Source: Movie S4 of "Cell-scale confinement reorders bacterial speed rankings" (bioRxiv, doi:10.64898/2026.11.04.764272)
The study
The authors compare how eight bacterial species move in open chambers and in PDMS microchannels 0.80-3.00 µm wide and 2 µm high. One species is Caballeronia insecticola, a bean bug gut symbiont with a polar bundle of flagella.

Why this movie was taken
To image flagella directly inside a channel. Live C. insecticola cells were labelled with a Cy3 NHS ester dye, which marks both flagellar filaments and cell surface, and placed in a 1.00-µm-wide channel in medium with 0.4% methylcellulose (a viscous polymer). Epifluorescence, 17 ms intervals (60 frames/s), played in real time. Pseudo-colour shows fluorescence intensity; dashed lines mark channel walls; small drawn cells are schematics of the swimming mode, not data. Two separately recorded cells, labelled "Wrapping" (bundle around the body) and "Unwrapping" (bundle trailing), appear one after the other, then together, wrapping above and unwrapping below. A clock in seconds is printed for each recording; the display fades in and out. Scale bar 2 µm.

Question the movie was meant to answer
Where are the flagella relative to the cell body in each recording, and how does each cell move along the channel?

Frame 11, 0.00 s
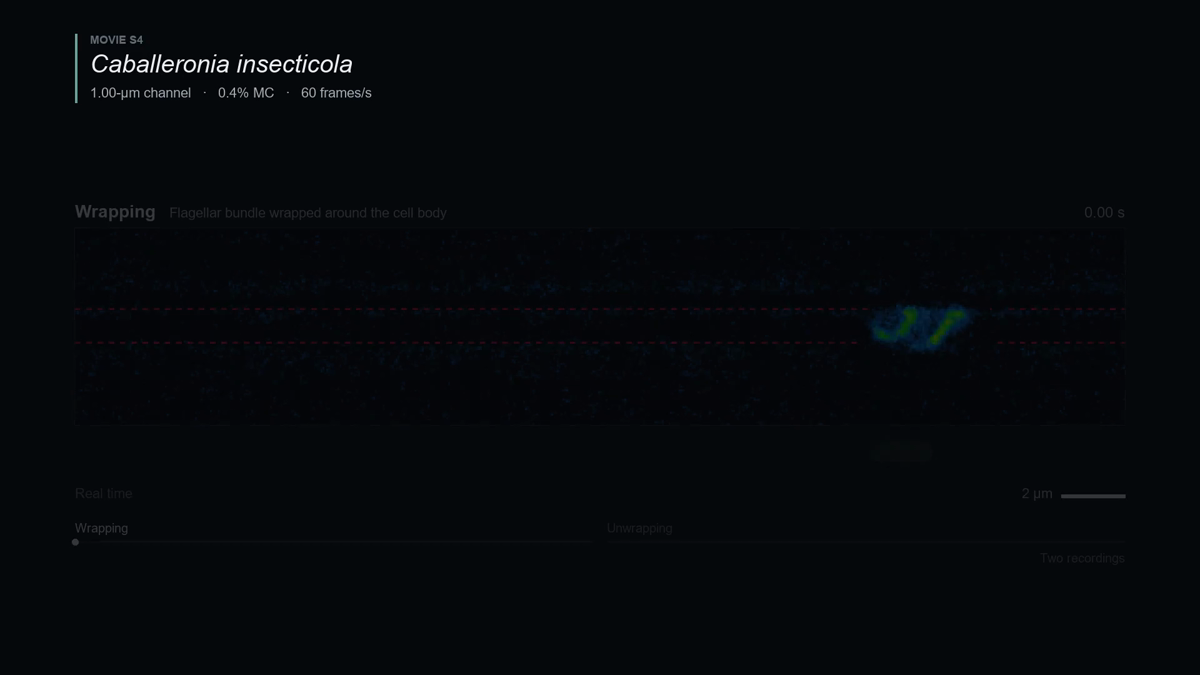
*Caballeronia insecticola* swims with a bundle of helical flagella anchored at one pole, each filament turned by an ion-driven rotary motor in the envelope. When the bundle trails, it pushes the body like a propeller. In this and some other polarly flagellated bacteria, the bundle can instead fold forward and coil around the body, often after motor reversal, so that the cell advances somewhat like a screw. This matters in the bean bug, where the symbiont must pass a very narrow gut passage to reach its crypts. The experiment asks where the bundle sits, and how the cell travels, when walls lie within a fraction of a micrometre and methylcellulose adds viscous drag.

At 0.00 s the cell is in the wrapped state: Cy3 marks intense oblique bands crossing the dimmer body, tilted the same way and roughly 1.2 µm apart, as expected for successive turns of a helical bundle. Only one tilt stands out, probably because one side of the coil is in better focus. No filament visibly extends beyond the roughly 3-µm labelled cell, which fills the channel's width, so the bundle must run very close to the walls. A single frame cannot show rotation, travel direction or which pole anchors the flagella.

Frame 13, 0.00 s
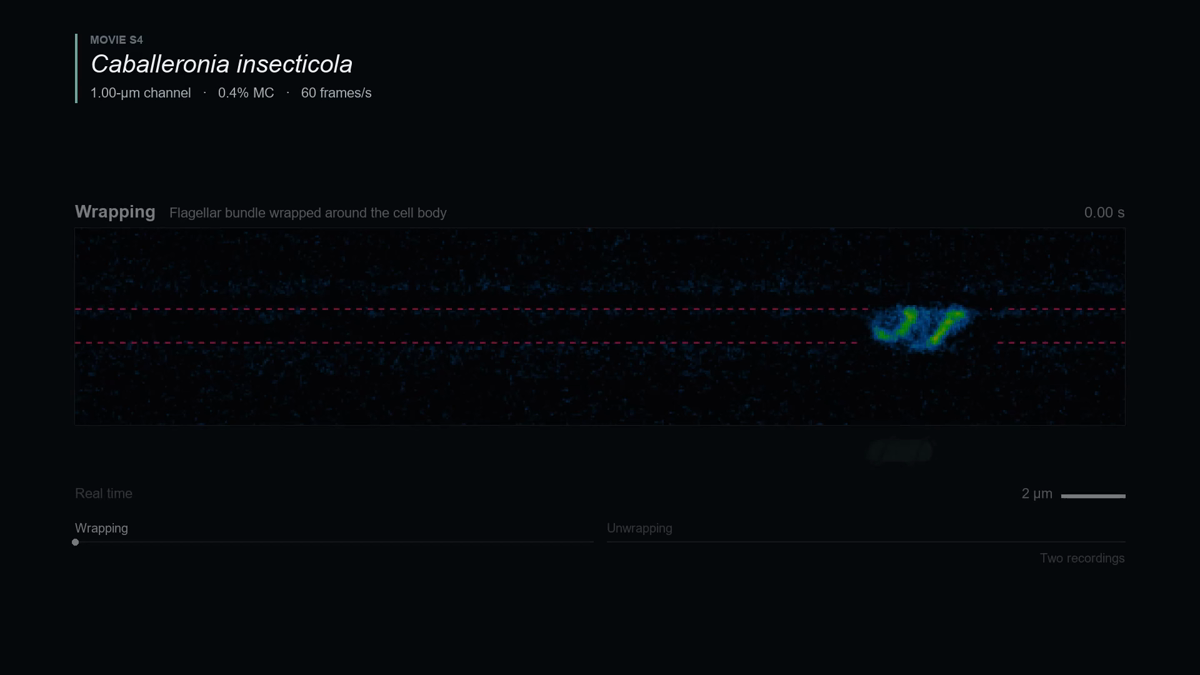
The wrapped cell has not moved on in time: the recording's clock still reads 0.00 s, and the body and its flagellar bands stay exactly in place while the display fades in. The rising brightness therefore says nothing about Cy3 labelling or motor activity, and the stillness does not mean the motors have stopped.

The clearer view does support a wrapped bundle. One Cy3 band bends at its lower end toward the nearer pole instead of ending as a straight bar, as a filament bundle would if it were curving around the edge of the body to its far side. Patchy dye on the cell surface would be unlikely to give two parallel, similarly tilted bands. The handedness of the coil and the pole that anchors it remain undetermined; band movement and cell displacement over successive exposures are needed to show whether the bundle is turning and driving the cell.

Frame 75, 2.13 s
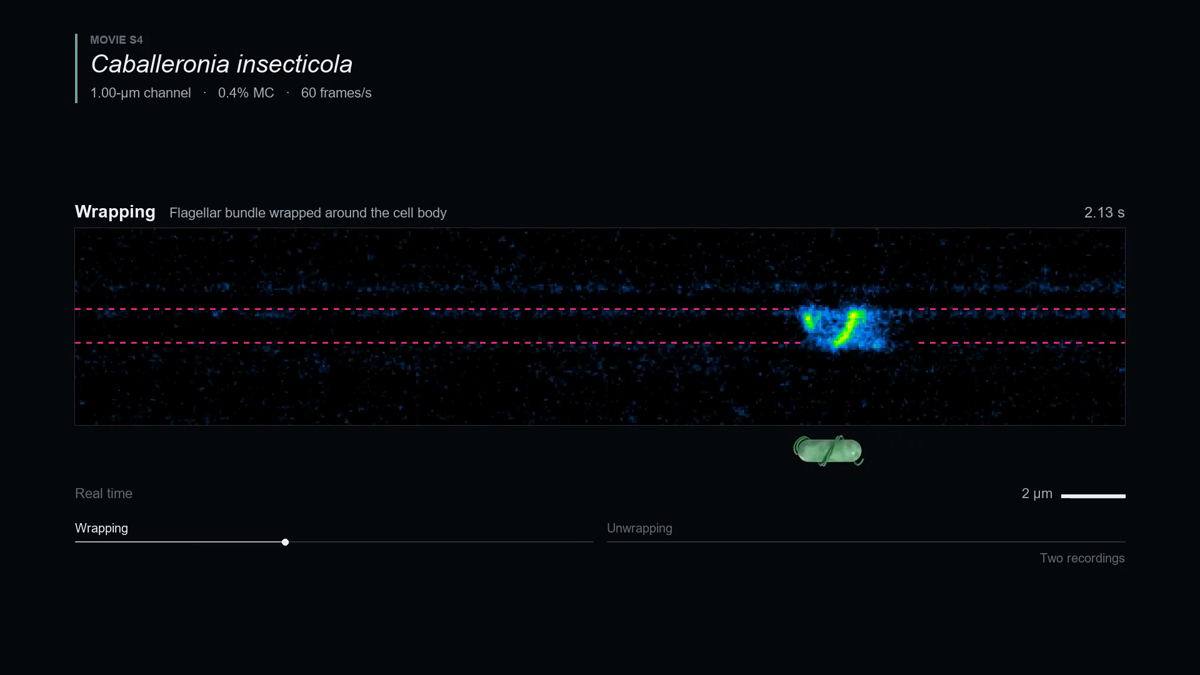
The wrapped cell is now swimming: over 2.13 s it advances a little over 2 µm, less than a body length, toward the pole near the hooked band. That averages roughly 1 µm/s, from about 0.7 µm/s at first to about 1.5 µm/s by the end, with no visible reversal.

The Cy3-marked bundle stays coiled around the body, and no filament clearly trails from either pole. A new oblique turn repeatedly appears at the leading pole, becomes the main turn in mid-body and then fades at the rear, always with the same tilt; fresh turns arrive near 0.50, 1.10 and 1.73 s. The coil thus sends a wave rearward about 1.6 times a second, as a rotating helix pushing the cell forward would. Fluid drift alone would not move turns along the body, although body roll in the opposite sense, driven by the motors' reaction torque, is included in this apparent rate. The cell gains about 0.4–0.6 µm per turn of a helix whose turns lie about 1.2 µm apart, so the coil screws forward with roughly half the travel lost to slip. In published work on this species entering the gut passage, wrapped cells travel with their motors in front (PMC12820085), so the leading pole probably anchors this bundle.

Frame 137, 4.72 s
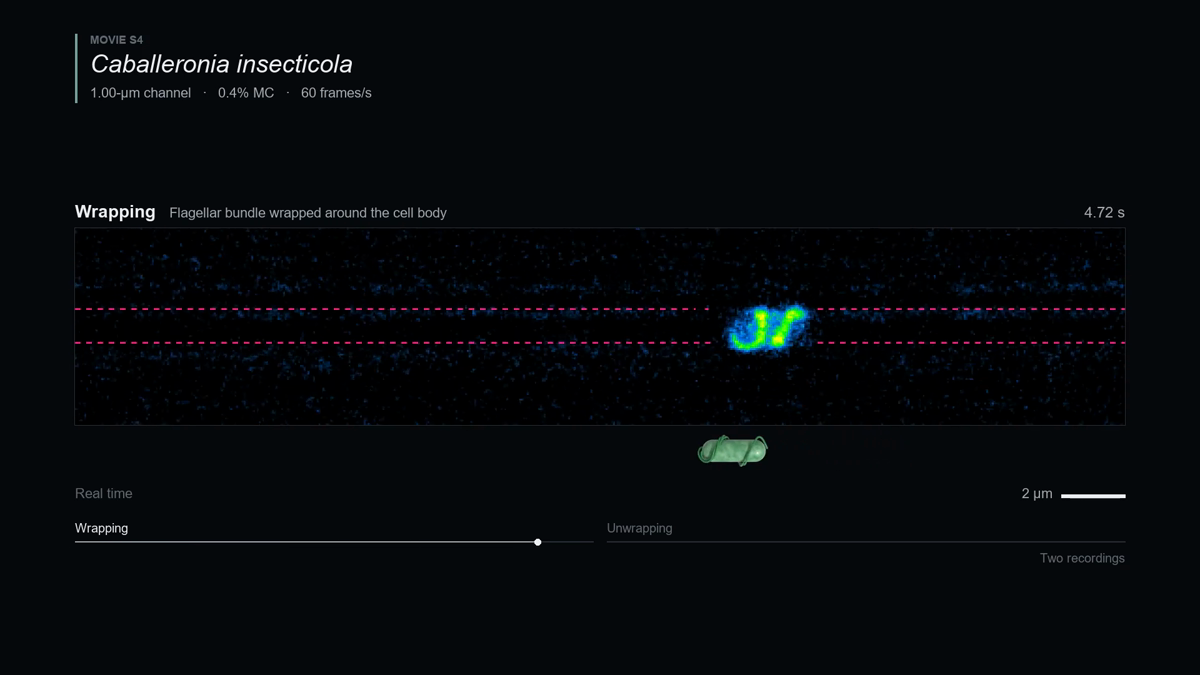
The wrapped cell keeps swimming in the same direction, advancing about 2.5 µm in 2.59 s, but not evenly: it moves at nearly 2 µm/s around 2.2–2.5 s, drops to about 0.5 µm/s around 3.3–3.6 s, then recovers to about 1 µm/s. No reversal or switch to a trailing bundle is visible, so the wrapped state persists for at least 4.7 s.

The Cy3-marked coil keeps sending turns from the leading pole to the rear. New turns arrive near 2.38, 2.70, 3.27, 4.12 and 4.63 s, so one rotation takes between about 0.3 and 0.85 s, and the longest one falls in the slow stretch. When two turns show they lie roughly 1.2 µm apart, and the front one curves around the leading pole, as expected of one continuous helix passing around the body.

The cell gains about half a micrometre for each of these turns, around half of what a slip-free screw would give. Slip is therefore moderate, and the slowdown is probably a slowing of the coil itself, from weaker motors or higher load. The movie cannot separate these, or say how much of the apparent turning is body roll.

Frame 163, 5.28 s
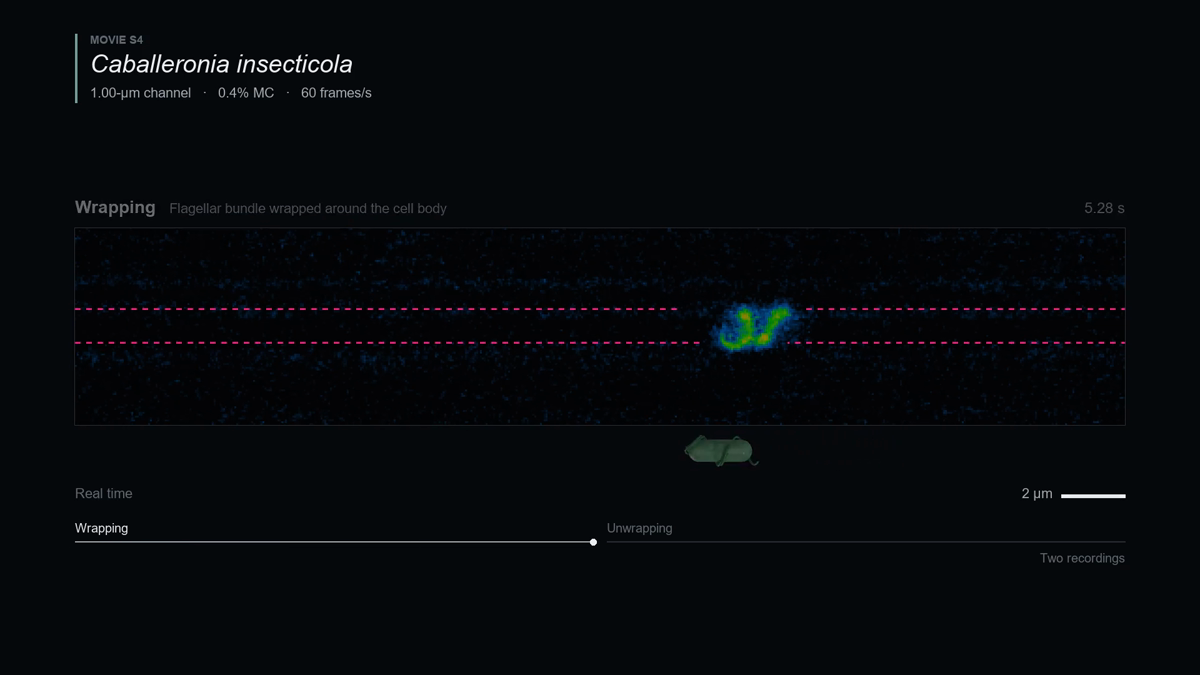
The wrapped cell keeps swimming in the same direction until its recording ends at 5.28 s, gaining roughly 0.4 µm in 0.56 s. That pace looks slightly slower, but shifting bands blur the cell's edges, so a real slowdown is uncertain. Over the whole recording it covers about 5 µm, near 1 µm/s, without visible reversal or unwrapping. Its final stillness is a held image.

The Cy3-marked bundle completes about one more rotation, from two oblique turns to one and back to two, with a fresh turn arriving near 5.20 s, about 0.57 s after the last. As before, the cell gains less than half a micrometre for it, so roughly half or more of the screw's travel is lost to slip. Through the one-turn stage, about 4.95–5.17 s, the leading end leans toward one wall, and it comes back as the new turn wraps around it. The same lean recurs in most earlier rotations, so the rotating coil probably makes the body wobble, although the changing position of the coil's own signal adds to the impression.

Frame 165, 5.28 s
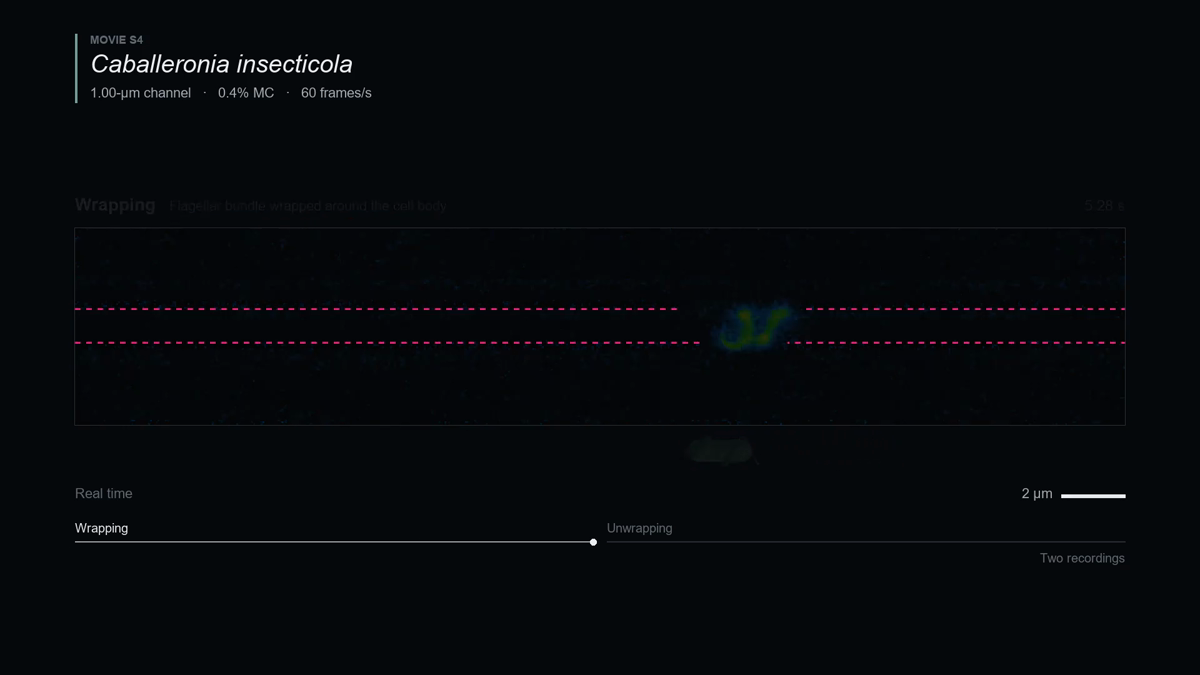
The wrapped cell shows no new behaviour: the clock stays at 5.28 s, and the body and both oblique turns of its Cy3-marked bundle hold exactly the same place and shape while the display fades out. The dimming is therefore not photobleaching, dye loss or unwrapping, and the stillness does not show that the motors stopped.

This recording thus ends with the bundle still coiled around the body and no filament visibly trailing. It shows that a wrapped cell can keep moving one way through a 1-µm channel for about 5 s, but not whether wrapping is needed for that, nor what happens afterwards. The unwrapped recording will offer a comparison under the same confinement and viscosity, but it follows a different cell, so a difference in speed could also reflect variation between individuals.

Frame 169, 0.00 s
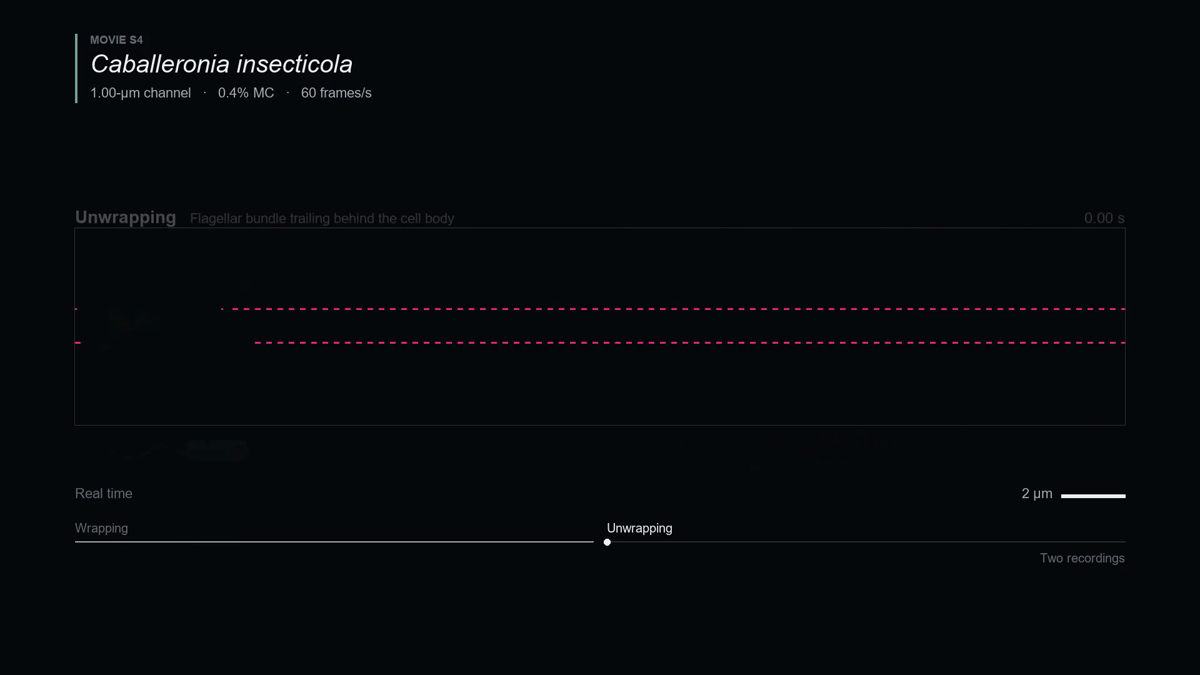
A different *C. insecticola* cell now begins the comparison, at 0.00 s on its own clock. The wrapped cell did not release its bundle; its recording simply ended, so the switch between swimming modes is not seen here.

The new cell is barely visible because the display is only starting to fade in. Its Cy3 signal is a faint, irregular patch under 2 µm long, which could be flagellar bundle, part of the body, or both. The label says the bundle trails, but that arrangement, the travel direction and any movement cannot yet be confirmed.

If the bundle does trail, its motors would push the body from behind. A body nearly filling the channel leaves fluid only a thin gap to slip past, so drag should be high, while the thrust would be made behind the body rather than in that gap. Whether this cell advances more slowly than the wrapped cell's roughly 1 µm/s is the test to come.

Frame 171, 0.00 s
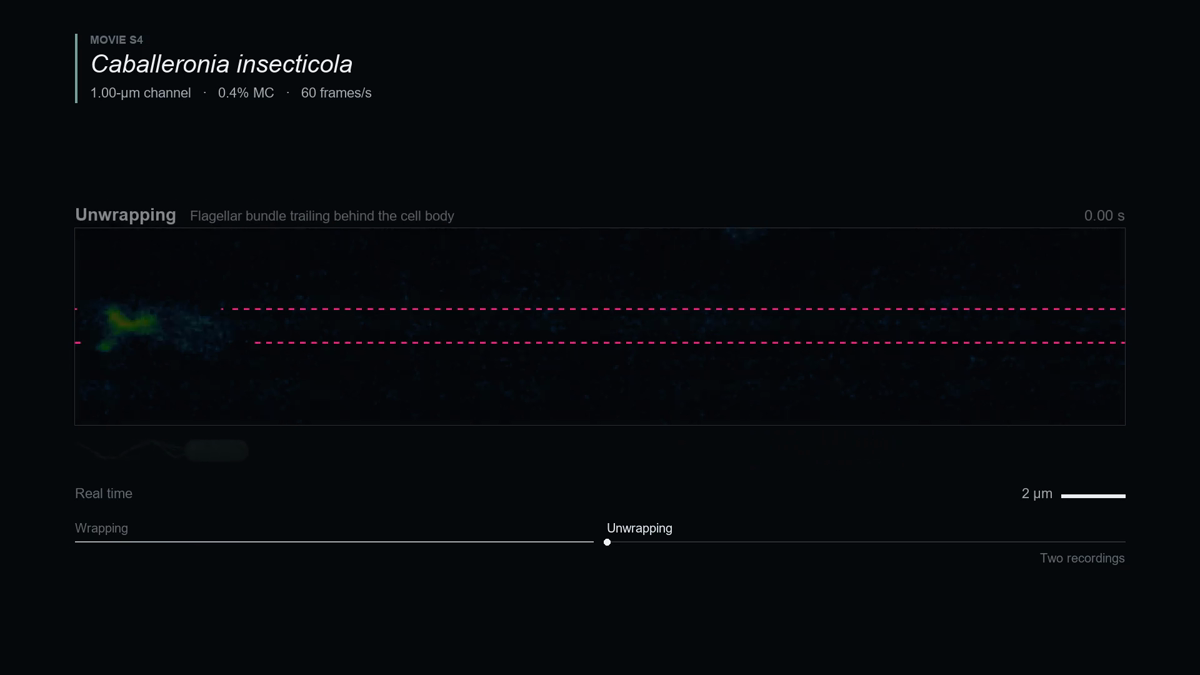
The second cell has not moved on in time: its clock still reads 0.00 s, and the rising brightness is the display fading in, so nothing can yet be said about its motors or swimming.

What emerges is two distinct regions, consistent with an unwrapped cell. An intense, bent Cy3 signal about 2 µm long, probably the flagellar bundle, adjoins a dimmer, diffuse stretch of roughly 2 µm, probably the body. The earlier patch of under 2 µm was therefore only the brightest part of a cell-plus-bundle about 4 µm long. Unlike the parallel bands crossing the wrapped cell's body, this strong signal is concentrated at one end and zigzags across most of the channel's width, as a helical bundle lying beyond the pole might.

The boundary between body and bundle is blurred, so some filaments could still overlap the body. If the bundle trails, the dim end should lead; displacement must confirm that.

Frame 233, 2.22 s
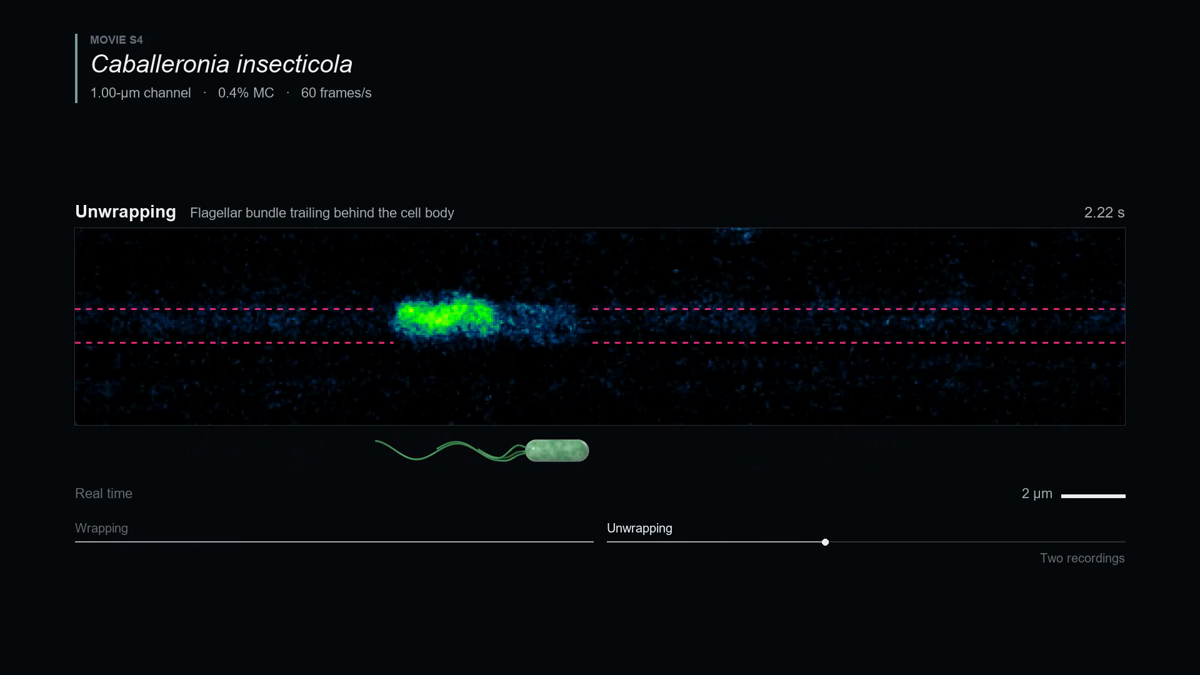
The second cell swims unwrapped, with its motors pushing from behind: the dim body leads and the intense Cy3-marked bundle trails from its rear pole. It advances about 11 µm in 2.22 s, nearly 5 µm/s, without visible reversal, roughly five times the wrapped cell's pace. So close walls do not make wrapping necessary for travel here, although two different cells cannot isolate the effect of bundle position.

The bundle forms a short wave with turns a little over 2 µm apart, about twice the spacing of the wrapped coil. Related symbionts' filaments, like this one's, change from a roughly 2-µm to a 1-µm pitch when they wrap (PMC12820085), so the two cells probably carry their filaments in different helical forms. Within the first half-second the bundle swings right across the channel, toward one wall at 0.05–0.13 s and past the other at 0.17–0.46 s, kinking where it meets the body, which suggests a flexible connection; it swings again near 1.80 s. Progress is uneven: about 2–3 µm/s during the first 0.3 s and 1–3 µm/s around 1.1–1.45 s, but 7–8 µm/s around 2.0–2.1 s. The bundle is sharp through most of the later slow stretch and broad at the fastest, perhaps because faster rotation blurs it. It extends about 3 µm, so the earlier 4-µm total was too short.

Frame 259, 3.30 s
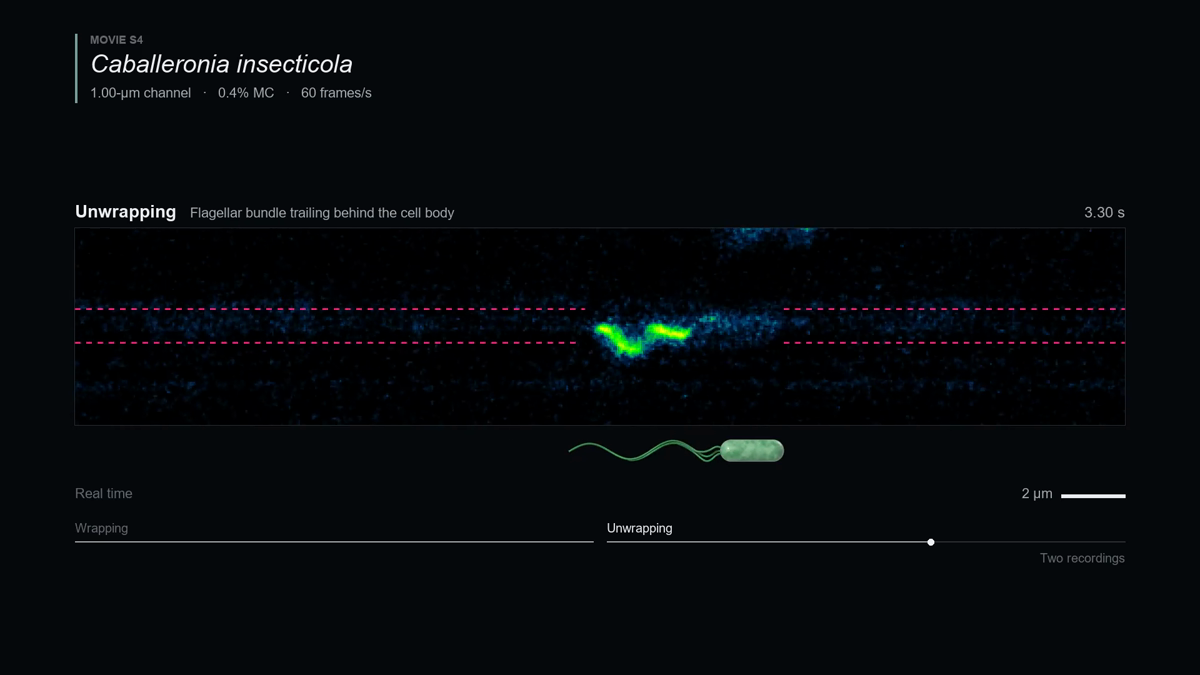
The unwrapped cell keeps pushing itself forward from behind, advancing about 6 µm in 1.08 s, or nearly 6 µm/s. It has now covered about 17 µm in 3.3 s, with the bright Cy3-marked bundle always behind the dim body and no reversal or sign of filaments folding forward. Pace still varies: it falls to about 1–3 µm/s around 2.55–2.65 s, then rises to about 7 µm/s by 2.9 s. During the slow phase the bundle is a sharp wave whose shape hardly changes from view to view, so its rotation has probably slowed too.

The cell also tilts. Around 2.5–2.75 s the bundle lies toward one wall while the body's leading end dips toward the other; by 3.13 s the bundle has crossed to the opposite side, and by 3.30 s the body is rising away from it. The body probably wobbles as it counter-rotates against the bundle, with the walls limiting its tilt, although changing wall contact could also flip it.

At other moments the bundle's crests and troughs change place, as a rotating helix would show. At 3.30 s a faint link joins its front end to the body, probably filament bases near the rear pole.

